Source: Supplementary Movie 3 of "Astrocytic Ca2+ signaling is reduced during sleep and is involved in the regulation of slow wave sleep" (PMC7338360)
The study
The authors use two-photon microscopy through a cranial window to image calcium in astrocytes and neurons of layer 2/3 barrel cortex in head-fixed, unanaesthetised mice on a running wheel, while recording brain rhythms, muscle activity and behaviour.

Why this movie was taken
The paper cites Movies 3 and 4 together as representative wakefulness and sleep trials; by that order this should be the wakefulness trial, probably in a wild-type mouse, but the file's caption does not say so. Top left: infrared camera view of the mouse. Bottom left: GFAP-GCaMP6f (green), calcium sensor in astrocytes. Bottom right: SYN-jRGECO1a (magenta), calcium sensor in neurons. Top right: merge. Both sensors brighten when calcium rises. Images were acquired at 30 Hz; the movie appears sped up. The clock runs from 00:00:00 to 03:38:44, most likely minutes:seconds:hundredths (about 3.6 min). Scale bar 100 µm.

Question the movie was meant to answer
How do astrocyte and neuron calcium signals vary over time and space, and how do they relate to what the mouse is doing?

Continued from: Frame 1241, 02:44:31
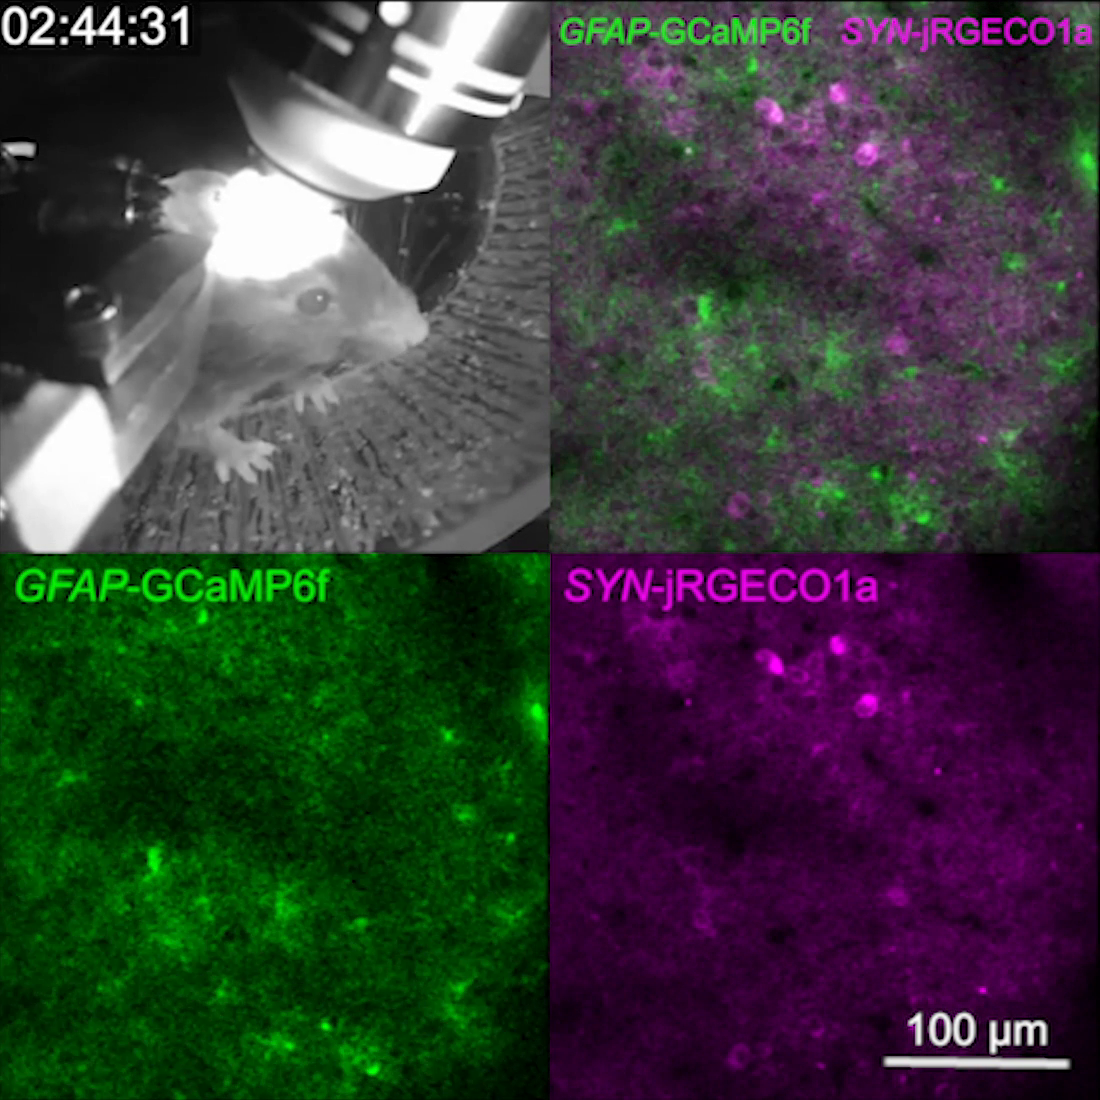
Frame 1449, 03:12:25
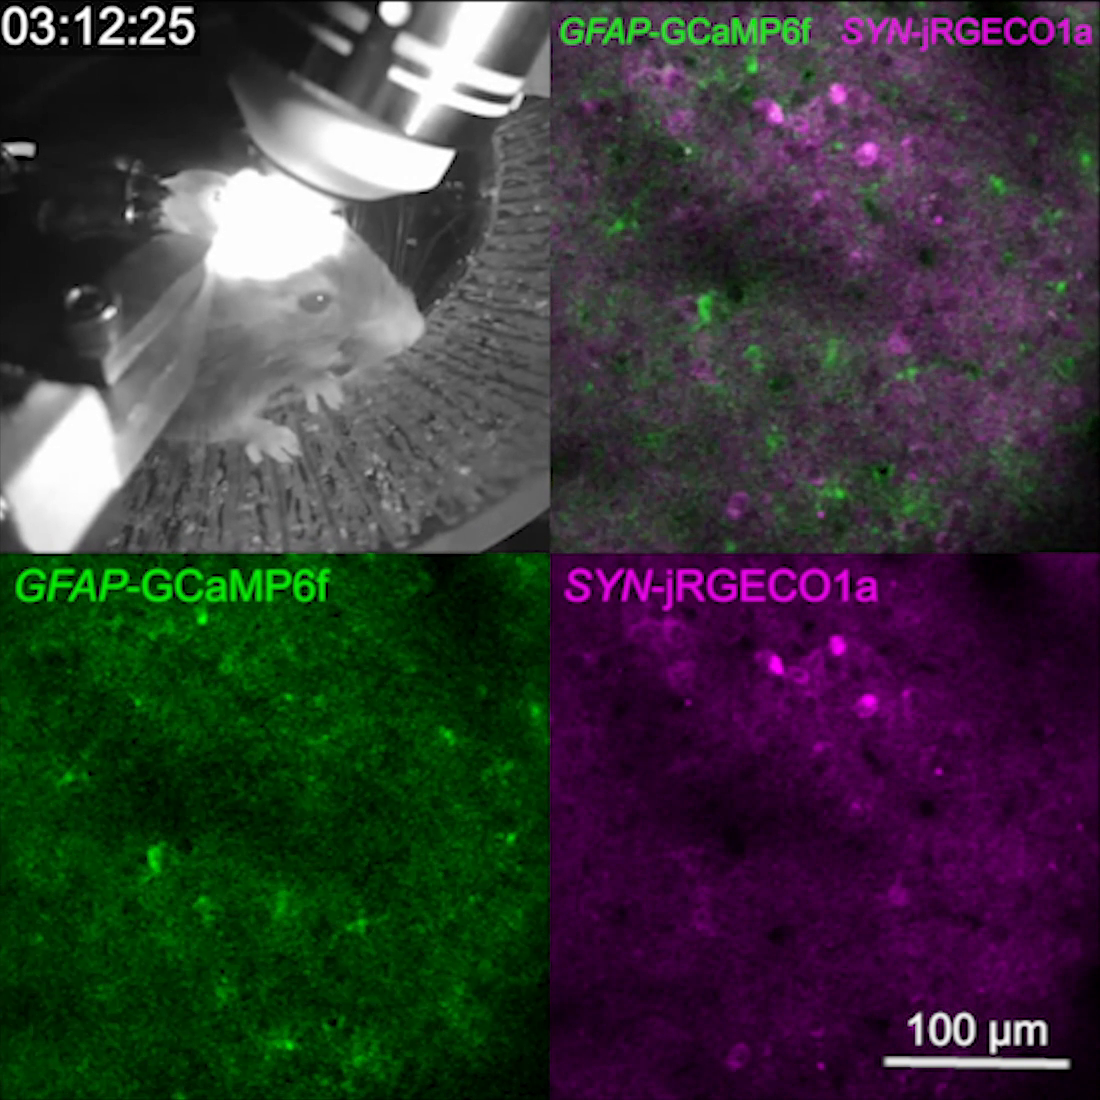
The astrocyte network has finished its response and settled back to baseline, about 15 s after the first local rises. Most of the remaining clearance happens by 167 s: the mesh below the dim central zone loses GCaMP6f, the patch at the field edge shrinks to a small spot, and a branched astrocyte nearby fades. One cluster of late responders keeps a faint tail until about 174 s. The compact spots seen before the event then persist, probably places with more sensor or steadily raised calcium.

No new network rise follows by 192 s, although the mouse, awake apart from brief blinks, makes repeated short steps that jerk the wheel, notably at 167, 172-175, 178, 184-188 and 192 s. An earlier bout of about 3 s, before the large response, had recruited some astrocytes. The silence now could mean that these steps carry little arousal or that the astrocytes are still refractory; in other mice, a second run within 30 s also raised astrocyte calcium much less than the first (PMC10278990).

Neuropil jRGECO1a surges near 175 s during stepping and rises slightly near 184 and 188 s, without recruiting astrocytes. The bright trio stays in place, so focus hardly explains the GCaMP6f loss.

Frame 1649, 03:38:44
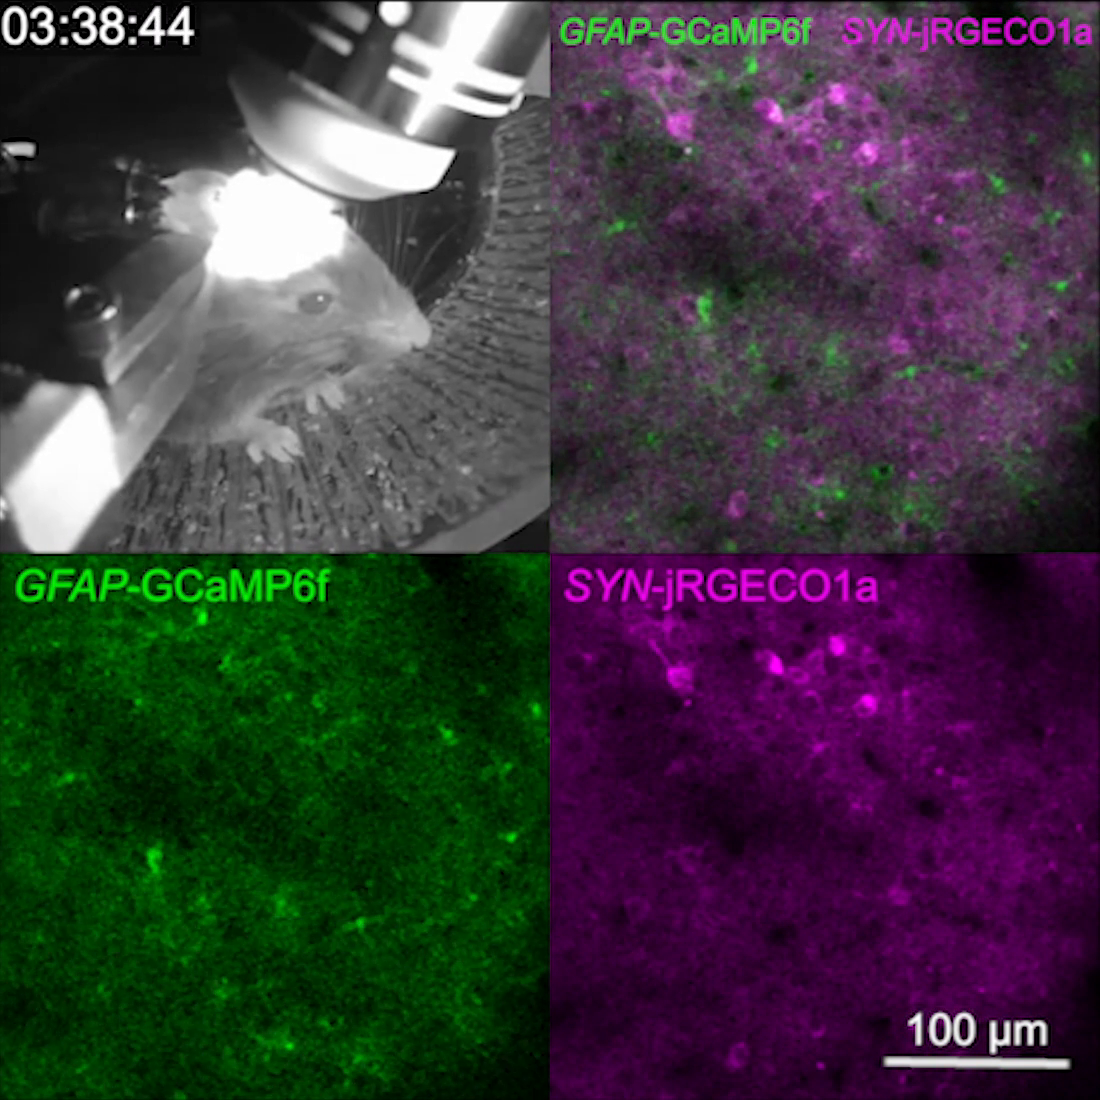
The astrocyte network stays at baseline for these last 26 s while neurons keep changing around it. Neuropil jRGECO1a brightens near 197 s, falls back by about 201 s and rises again near 211 s, and the tapered neuron fires bursts near 201, 206 and 213 s. A soma about 50 µm from the bright trio brightens near 201-203 s, dims, and lights up abruptly in the last sample at 219 s together with a thin process some 20 µm long, probably a dendrite filling with calcium as spikes travel back from the soma. GCaMP6f shows no network rise after these neuronal events and keeps its compact spots.

The mouse is awake with its eye open and mostly still, but takes small steps near 203-205, 207, 215 and 218 s that move the wheel a little. More than 40 s after the large response cleared, brief steps with little arousal seem a better explanation for the quiet than exhausted stores. Across the movie, astrocytes track sustained walking better than neuropil firing: three earlier bouts brought partial responses and the longest one a field-wide event, whereas short steps brought none. Noradrenaline remains an inference.

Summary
In layer 2/3, neurons signal with fast calcium entry during firing. In other work, astrocytes release calcium more slowly from IP3-gated stores, often driven by noradrenaline. For the first 52 s the mouse only shifted or took short steps. Neurons fired singly and their neuropil surged several times (such as near 6, 27, 36 and 50 s), while astrocyte calcium stayed near baseline. Three bouts of stepping then brought partial astrocyte responses: about a fifth of the field at 52-57 s, a tenth at 62-66 s, and about half at 78-83 s. From 88 to 151 s the mouse was mostly still and only single astrocyte sites rose (113-126 s and 130 s).

After one short step at about 152 s, jRGECO1a rose across neurons and a first astrocyte territory brightened within half a second of each other. Other astrocytes joined from separate sites, most of the field starting between about 155 and 156.5 s as the mouse began to run. Calcium peaked near 159 s, fell steadily despite continued running, and was close to baseline by 167 s, with one faint tail to 174 s. Neurons and short steps continued to the end, but no further network response followed.

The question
The movie answers much of it. Neurons change within a second, at single somata or across the neuropil, throughout. Astrocytes combine rare local events (01:56:16) with slower responses of many cells, the largest filling the field (02:37:20). Astrocytes follow behaviour better than neuropil firing: surges near 36, 127 and 145 s without movement recruited no network response, whereas four bouts of stepping or running lasting about 3 s or more did, and the longest was also the largest. In the companion sleep movie, astrocytes stay quiet through NREM and REM sleep and rise over most of the field around awakening, without the wheel turning, so arousal and not the act of walking may be what matters.

The link is not fixed. Steps of about a second recruited none, nor did repeated stepping after the large event, and calcium fell during continued running (02:40:31, 02:42:07). With no measure of noradrenaline and possible focal shifts during movement, the cause remains unresolved.

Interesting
1. Astrocytes ran out of phase: the first territory peaked near 156 s and had lost half its rise by about 159 s, while cells beyond the dim central zone were still filling and one at the field edge held until about 163 s. Beyond the first cell, onset hardly depended on distance from it, which fits a shared trigger with each cell running its own release cycle. I am confident of the stagger, less of the cause. Volumetric imaging with single-cell timing, with gap junctions blocked, would test it.

2. Running at about 160-163 s did not refill the emptying astrocytes, and stepping at 172-188 s evoked nothing. IP3 receptors may be refractory, stores depleted or noradrenaline waning; a weaker astrocyte response to a second run within 30 s is reported elsewhere (PMC10278990). Yet the smaller responses at 52-83 s followed one another within 5-13 s, so any refractoriness probably depends on how large the preceding response was. Paired locus coeruleus stimulations at varied intervals, with noradrenaline and store-calcium sensors, would separate these.

3. The large response had recruited more than half the field by 154.5 s, while the wheel was still, after only one short step. Arousal may set the threshold, with running reinforcing it. This is tentative, from one event. Many trials with pupil size, whisking, muscle activity and noradrenaline recorded together, with focus corrected, would test it.

